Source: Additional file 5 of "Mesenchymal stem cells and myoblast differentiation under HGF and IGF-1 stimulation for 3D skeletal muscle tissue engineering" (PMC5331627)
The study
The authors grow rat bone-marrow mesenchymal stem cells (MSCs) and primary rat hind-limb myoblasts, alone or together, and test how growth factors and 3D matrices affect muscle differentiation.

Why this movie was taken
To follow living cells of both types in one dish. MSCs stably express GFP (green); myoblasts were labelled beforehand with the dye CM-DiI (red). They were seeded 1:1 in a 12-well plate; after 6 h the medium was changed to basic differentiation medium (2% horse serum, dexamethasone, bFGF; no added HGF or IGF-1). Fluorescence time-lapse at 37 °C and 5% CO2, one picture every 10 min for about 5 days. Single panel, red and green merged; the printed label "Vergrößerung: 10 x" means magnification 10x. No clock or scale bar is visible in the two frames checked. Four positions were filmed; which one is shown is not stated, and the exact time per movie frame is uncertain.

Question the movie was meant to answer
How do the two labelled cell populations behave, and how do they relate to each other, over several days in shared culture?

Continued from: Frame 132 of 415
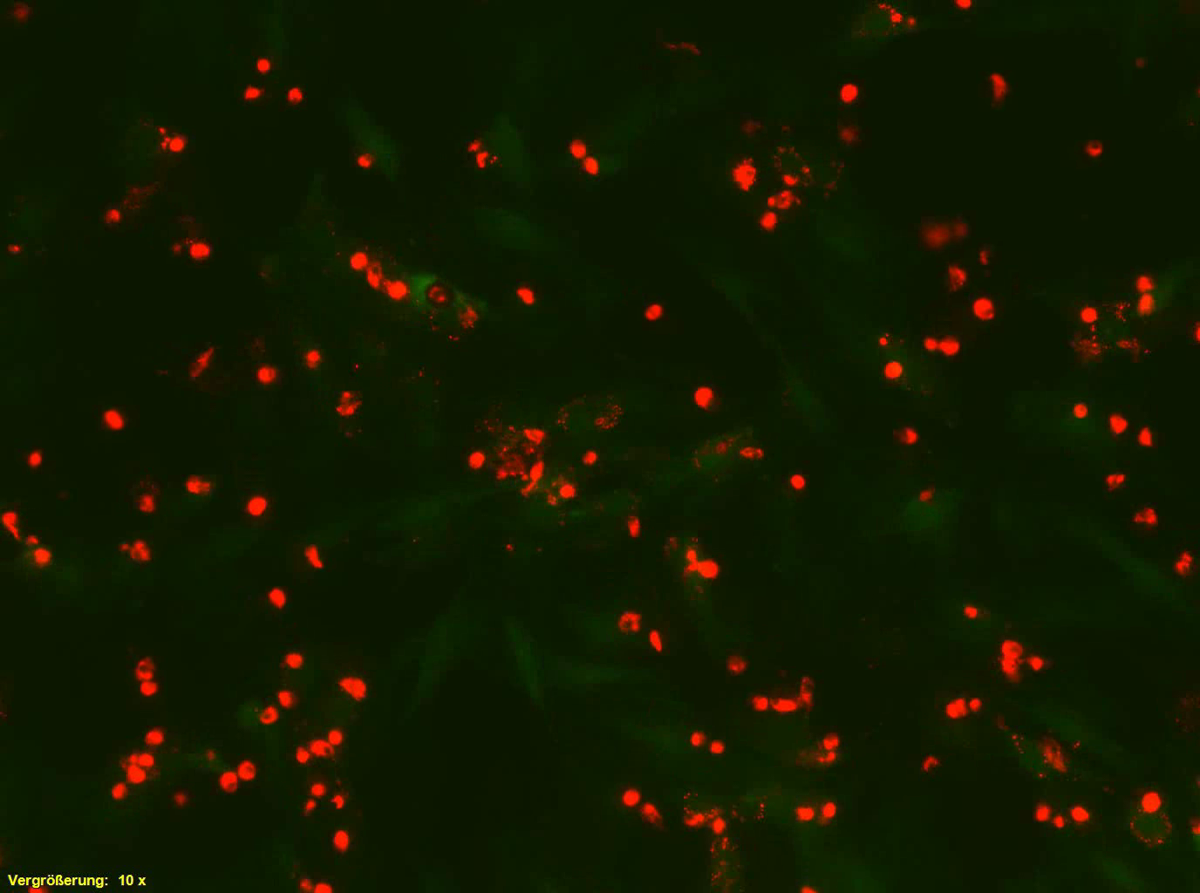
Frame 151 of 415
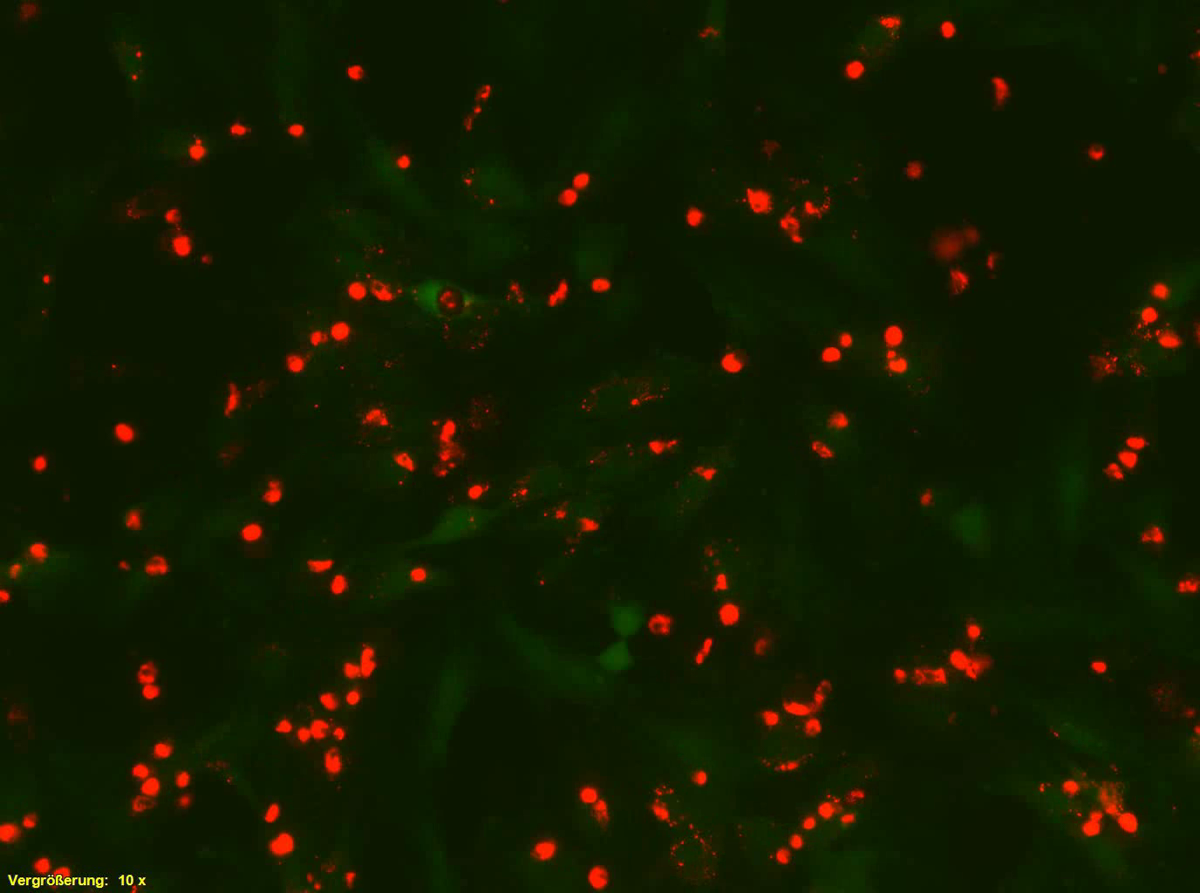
The MSCs are still proliferating, now more convincingly: just above centre, one MSC rounds into a disc that becomes two equal, compact GFP bodies, which then dim and elongate as they spread. Below centre, a faint, flat MSC condenses into a single disc and then another touching pair as its neighbours stay spread. Neither pair carries obvious CM-DiI, so these look like daughters rather than MSCs drawn together by shared cargo, though chromosomes are unseen. The GFP-positive area grows in this interval from about 11% to 17% of the field while the number of compact CM-DiI bodies stays steady, as expected if the MSCs are the population that expands, with spreading contributing. A third MSC, left of centre, has just contracted and brightened; its fate is open.

The central clump disperses into several slender, faint MSCs, with CM-DiI grains strung along them. One compact body leaves down and left within the outline of an elongated MSC, which supports transport by MSCs rather than myoblast crawling.

The ringed CM-DiI body stays inside its MSC as that cell becomes more compact. This favours stable internalisation, but its intact ring shows no clear breakdown yet. At right, bodies briefly align into a nearly continuous streak, then separate again, so this was not lasting fusion. No myotubes are visible.

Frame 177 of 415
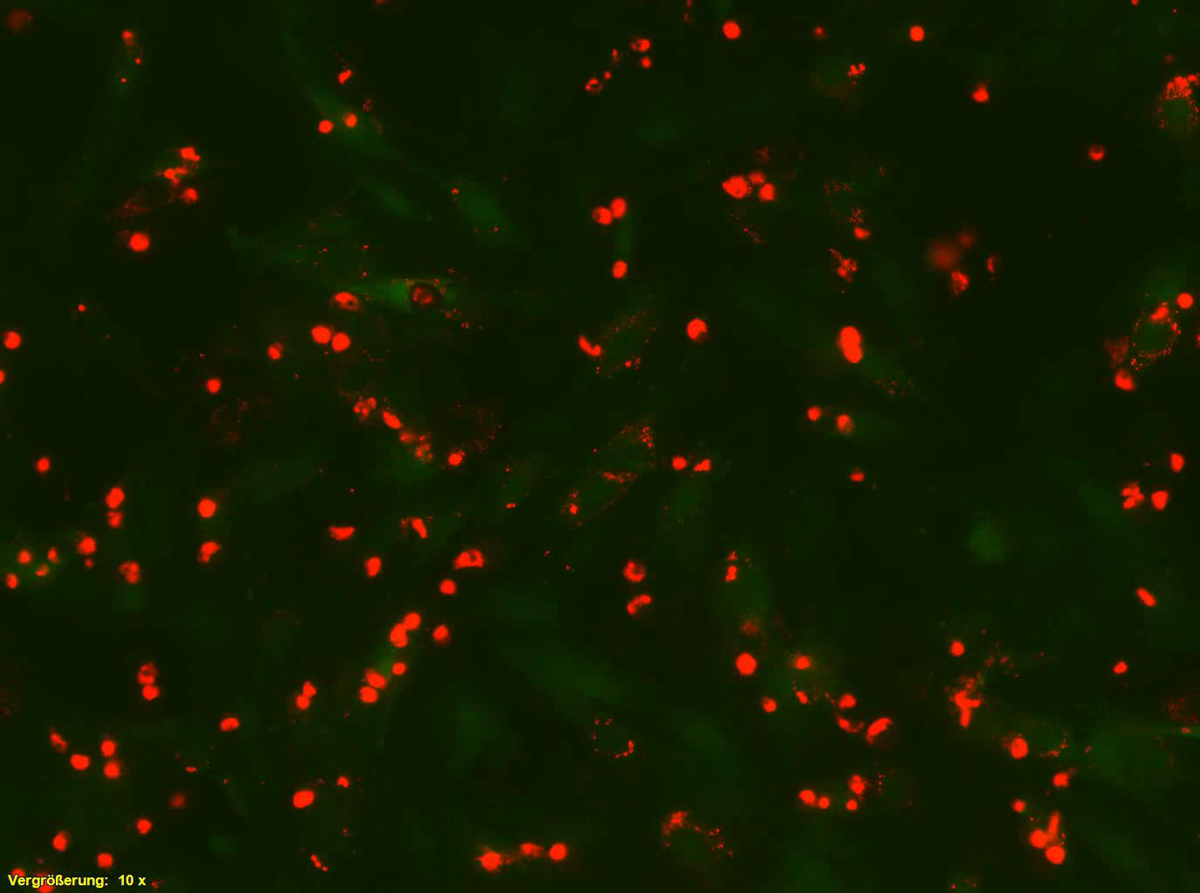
The contracted MSC left of centre divides: one frame later it is two round, touching GFP bodies, which draw apart and respread within about three frames. The touching pair below centre flattens just as fast, its GFP fading almost at once, as expected if new daughters regain adhesion. A third MSC, at right, stays fairly compact throughout, which argues against mitosis there.

MSCs continue to reshuffle myoblast bodies. At lower left, the large group stretches, partly regathers and ends as a slanting file with GFP rising among its members, probably as a carrier MSC contracts. A nearby doublet never moves, so perhaps it sits on the dish and not on an MSC.

CM-DiI grains now ring ovals in more cells, some faintly GFP-positive inside. GFP can enter nuclei, so these are probably MSCs with dye in perinuclear endosomes or lysosomes. The ringed body remains recognisable as its MSC re-elongates, so any digestion is slow. No myotubes are visible.

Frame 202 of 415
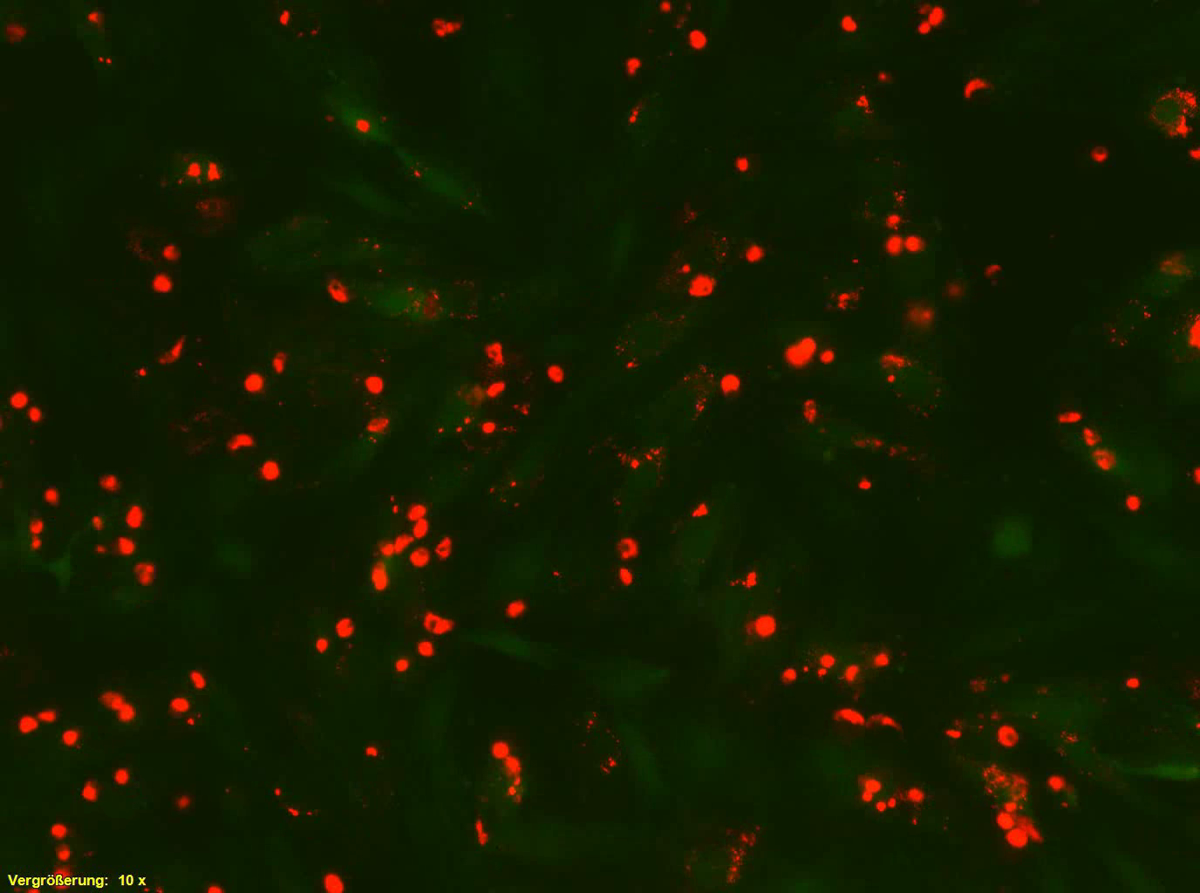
The MSCs keep dividing, so the dye-loaded bodies on or in them are still being rearranged. Beside the slanting file, an MSC shows as two touching GFP bodies, which respread as flat cells within about three frames. Soon after, farther right, a flat MSC condenses into a disc, becomes two adjoining bodies and then two spindles that draw apart. A third pair appears briefly above the MSC with the ringed body. At the lower right edge, an MSC turns bright and branched, then slender, which looks more like migration.

The slanting file gathers into a clump around a GFP-positive MSC, then reopens as an upright file of separate bodies. The doublet I thought was on the dish shifts as a unit, so it may have a faint MSC carrier too.

The ringed body changes abruptly: as its MSC flattens, the GFP rim opens on one side within about four frames, leaving a dim, grainy patch at the cell's margin. Its CM-DiI falls only slightly across this step. Opening or collapse of the surrounding vacuole, or movement of the body to the cell edge, therefore fits better than sudden digestion. The compact MSC at right persists, further weakening mitosis there. No myotubes are visible.

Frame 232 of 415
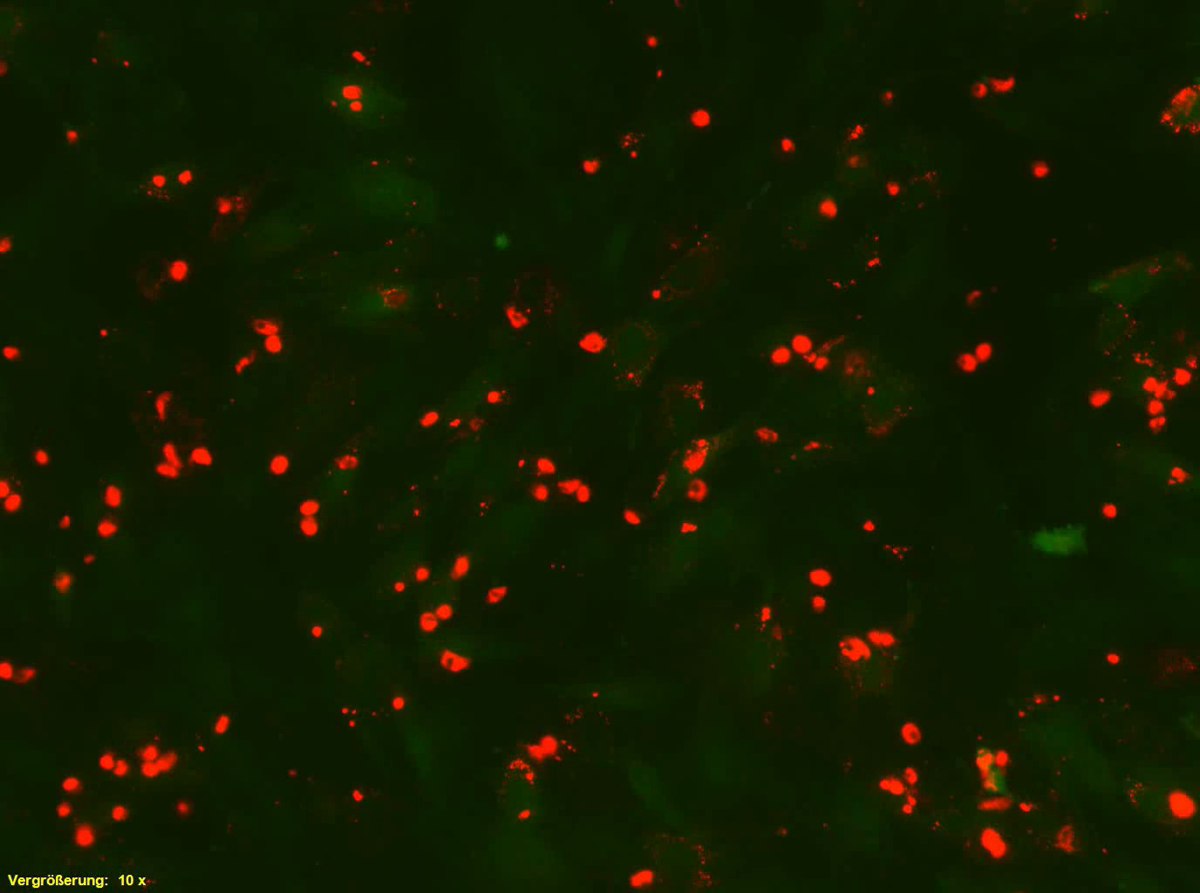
MSC division with passive sharing of the myoblast-derived bodies still fits best. The upright file below centre regathers and travels down; then GFP among its CM-DiI bodies gathers into one bright body, is two rounded bodies a frame later, and soon fades as the group loosens into scattered, separate bodies. Rounding, splitting and respreading of one carrier MSC would do this; two MSCs contracting together is less likely. A similar GFP concentration has just appeared within the lower-right group; its outcome is open.

Not every compact MSC is in mitosis. The one at right has stayed compact throughout, shifted outward and now become brighter and ragged-edged, perhaps a stressed or poorly spread cell. A tiny GFP body above centre drifts without respreading, so it may be a cell fragment.

The former ringed body remains a grainy patch at the edge of its MSC. The ring does not return, which weakens a passing focus change as the explanation, while the persistence of its dye means that any digestion is slow. Other faintly GFP-positive MSCs show grain-lined ovals. No myotubes are visible.

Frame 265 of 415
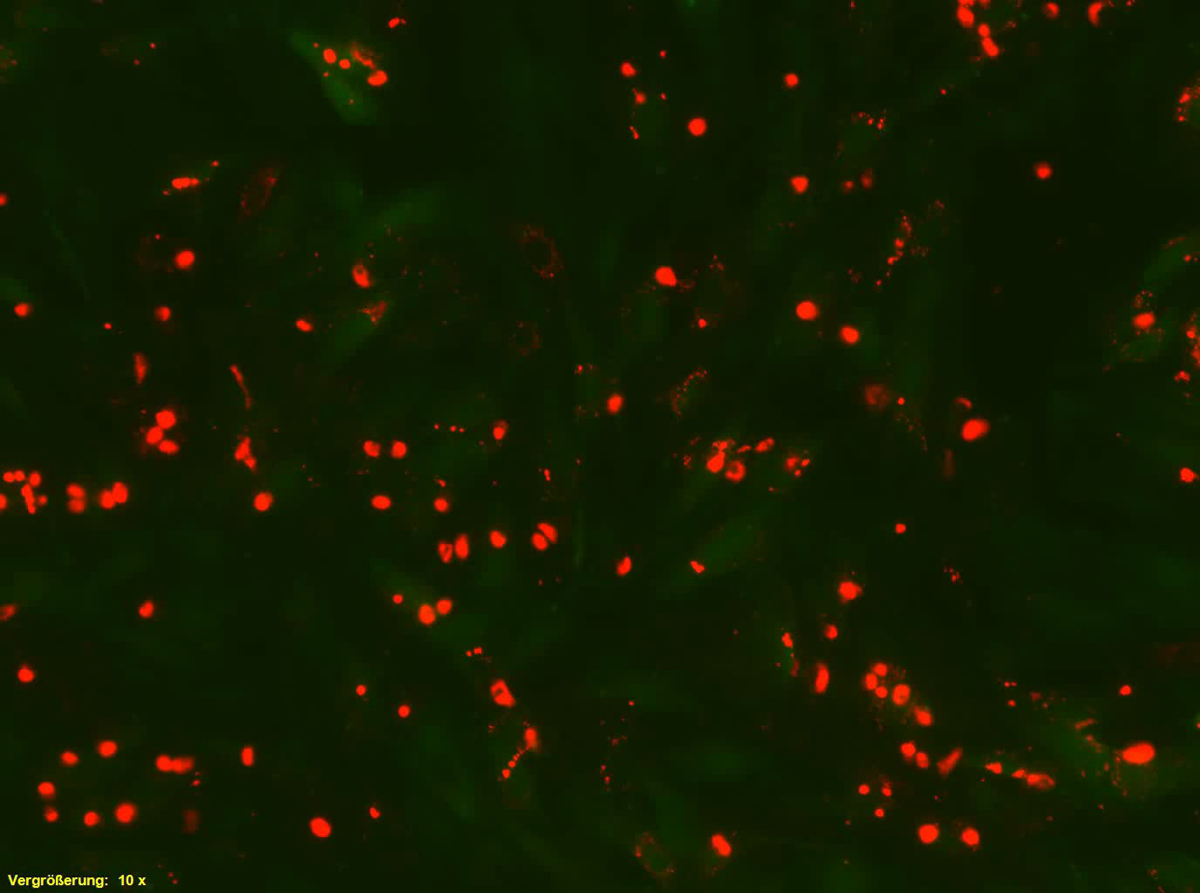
MSC proliferation and cargo-sharing continue, but the compact MSC at right probably never divided. It contracts from its ragged outline into a bright, smooth disc, stays single and rounded far longer than mitosis should take, and drifts out of view. Such lasting loss of spreading suggests stress or weak attachment. A neighbouring CM-DiI body drifts the same way, so both may be riding on faint MSCs.

By contrast, a flat MSC at upper left condenses into two adjacent GFP bodies with thin processes. One daughter flattens and fades; the other stays bright, lengthens and migrates up to the dye-carrying MSC near the top left, where their outlines now overlap. The bright mass there is thus probably two cells in contact. Brief pairs at upper right look like further divisions.

The GFP flare in the lower-right group lengthens and parts: a compact GFP-positive cell keeps most of the bodies while a slender one draws away with a streak of dye, so this carrier has probably divided too. The bodies then string out, forming a slanting file with the group above. The former ringed body persists as a grainy patch, with no clear further breakdown. At right, a doublet now shares one outline, but contact or overlap could explain this; no myotubes are visible.

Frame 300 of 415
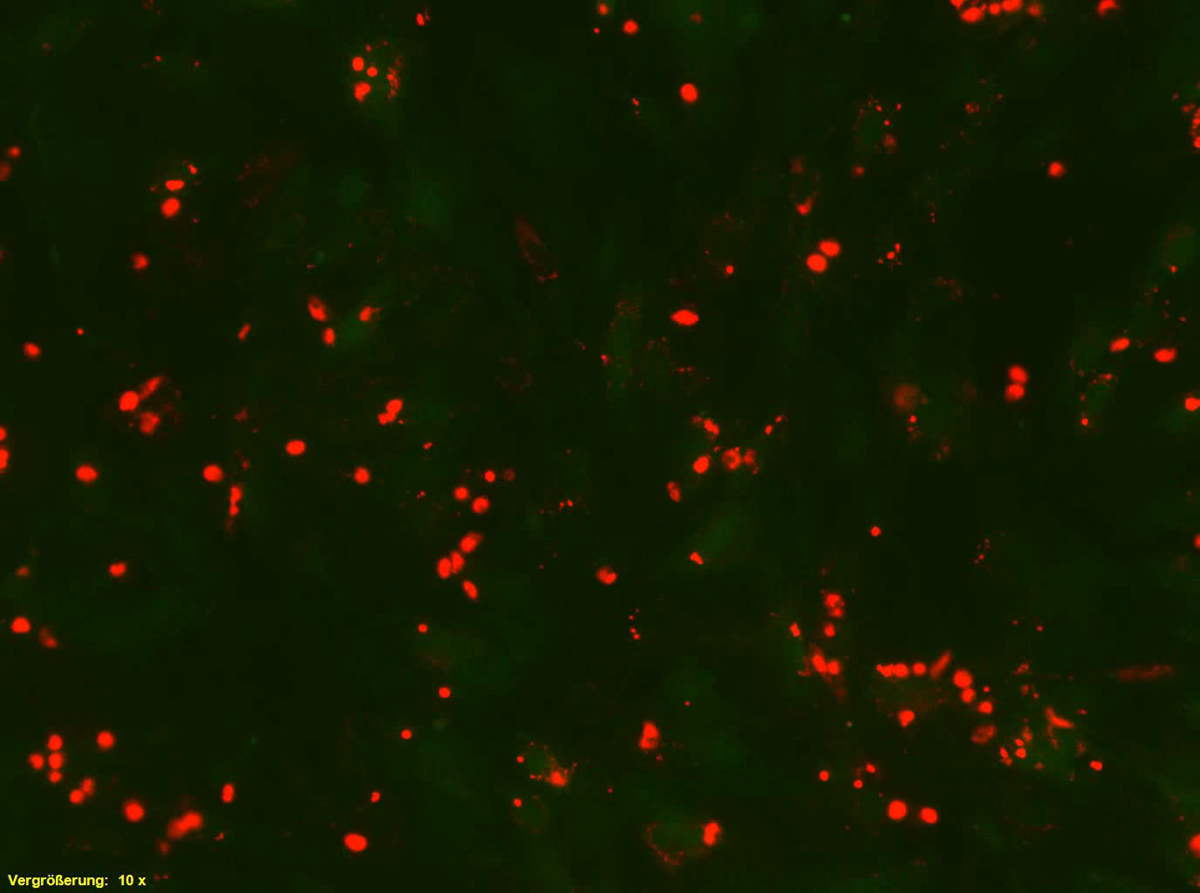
MSCs keep dividing and respreading while rearranging the myoblast-derived bodies. At the right edge, an MSC loaded with CM-DiI becomes compact, then shows as two GFP bodies, the nearer one clearly dye-laden. Near top centre, a flat MSC beside CM-DiI bodies contracts, lengthens and parts: a compact cell carries the bodies upward and a faint, flat cell stays behind. At left, another contracts and leaves two faint cells either side of one body. Such short sequences last only a few frames, as mitosis and respreading would. Near the top left, the overlapping MSCs probably separate again, one moving up out of view while the other respreads with its bodies together.

At lower right, the bodies split into two groups, regather, then open into a row along a faint, grain-filled outline, probably a carrier MSC. The right-hand doublet that seemed to share one outline is again two distinct bodies, so that was contact, not fusion.

In the left-hand triplet, one body stays compact while its neighbours become a hazy, grainy patch and a streak. The former ringed body also remains hazy. Slow dye breakdown inside MSCs could explain both, though overlap could mimic it. No myotubes are visible.

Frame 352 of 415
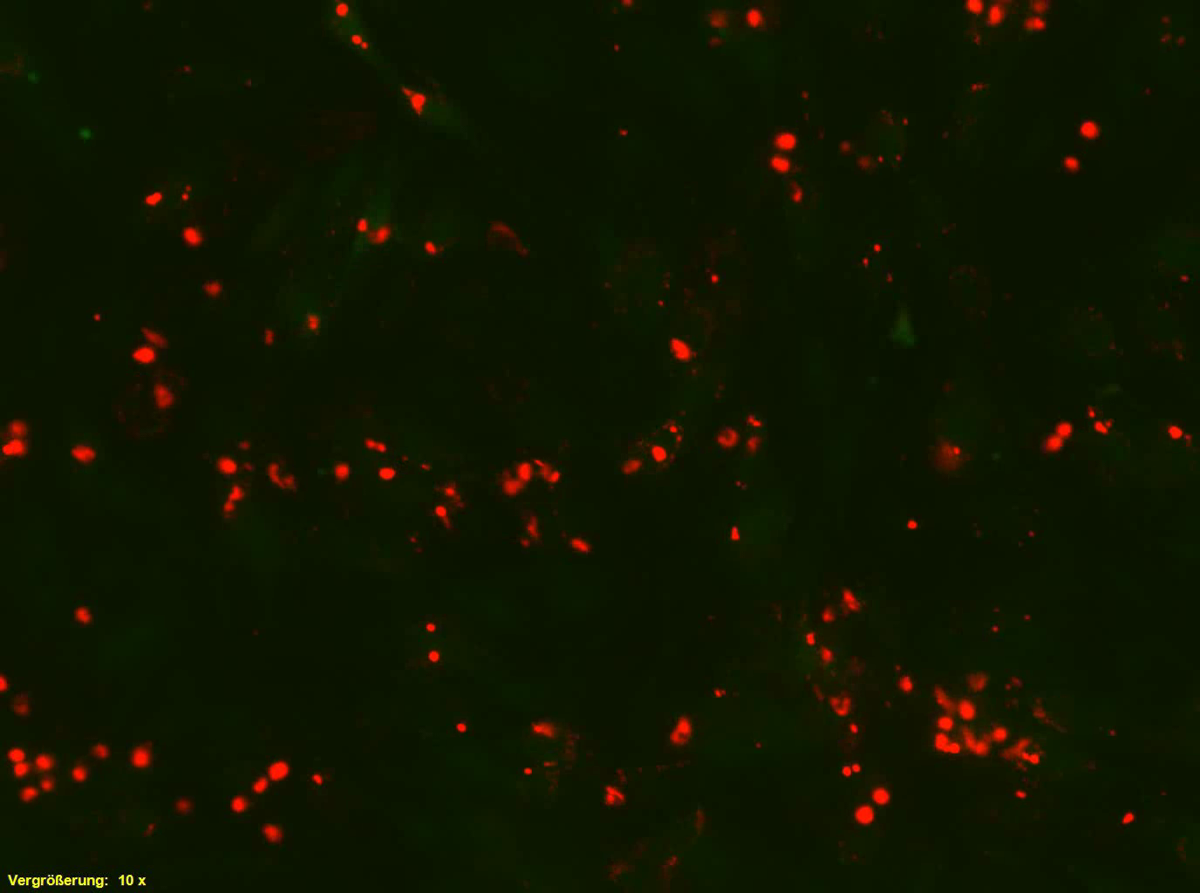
MSCs are still dividing and redistributing the myoblast-derived bodies, and the MSC near the top left shows both together. It draws into a slender spindle, lining its bodies up in a slanting file, then brightens, shortens with thin trailing processes and cleaves within about four frames. Each GFP-positive daughter keeps its own set of bodies, although the mother never became fully round. Left of centre, another dye-carrying MSC parts into two, each with a body, and a GFP flare at the right edge resolves as a pair with dye in both cells.

Left of centre, bodies also sweep into a curved, almost continuous row, outline an oval, then disperse as separate bodies. This is what cargo moving around a carrier's nucleus would do, and it argues against a myotube. The lower-right row likewise opens into a ring before tightening into a clump of distinct bodies.

GFP, the CM-DiI bodies and the background all dim together in this interval, so weaker illumination or exposure explains the fading better than loss of cells. A compact MSC with little dye has appeared right of centre. The left-hand triplet opens, leaving one body at the edge of a grain-lined oval, so overlap may explain some of its earlier haze.

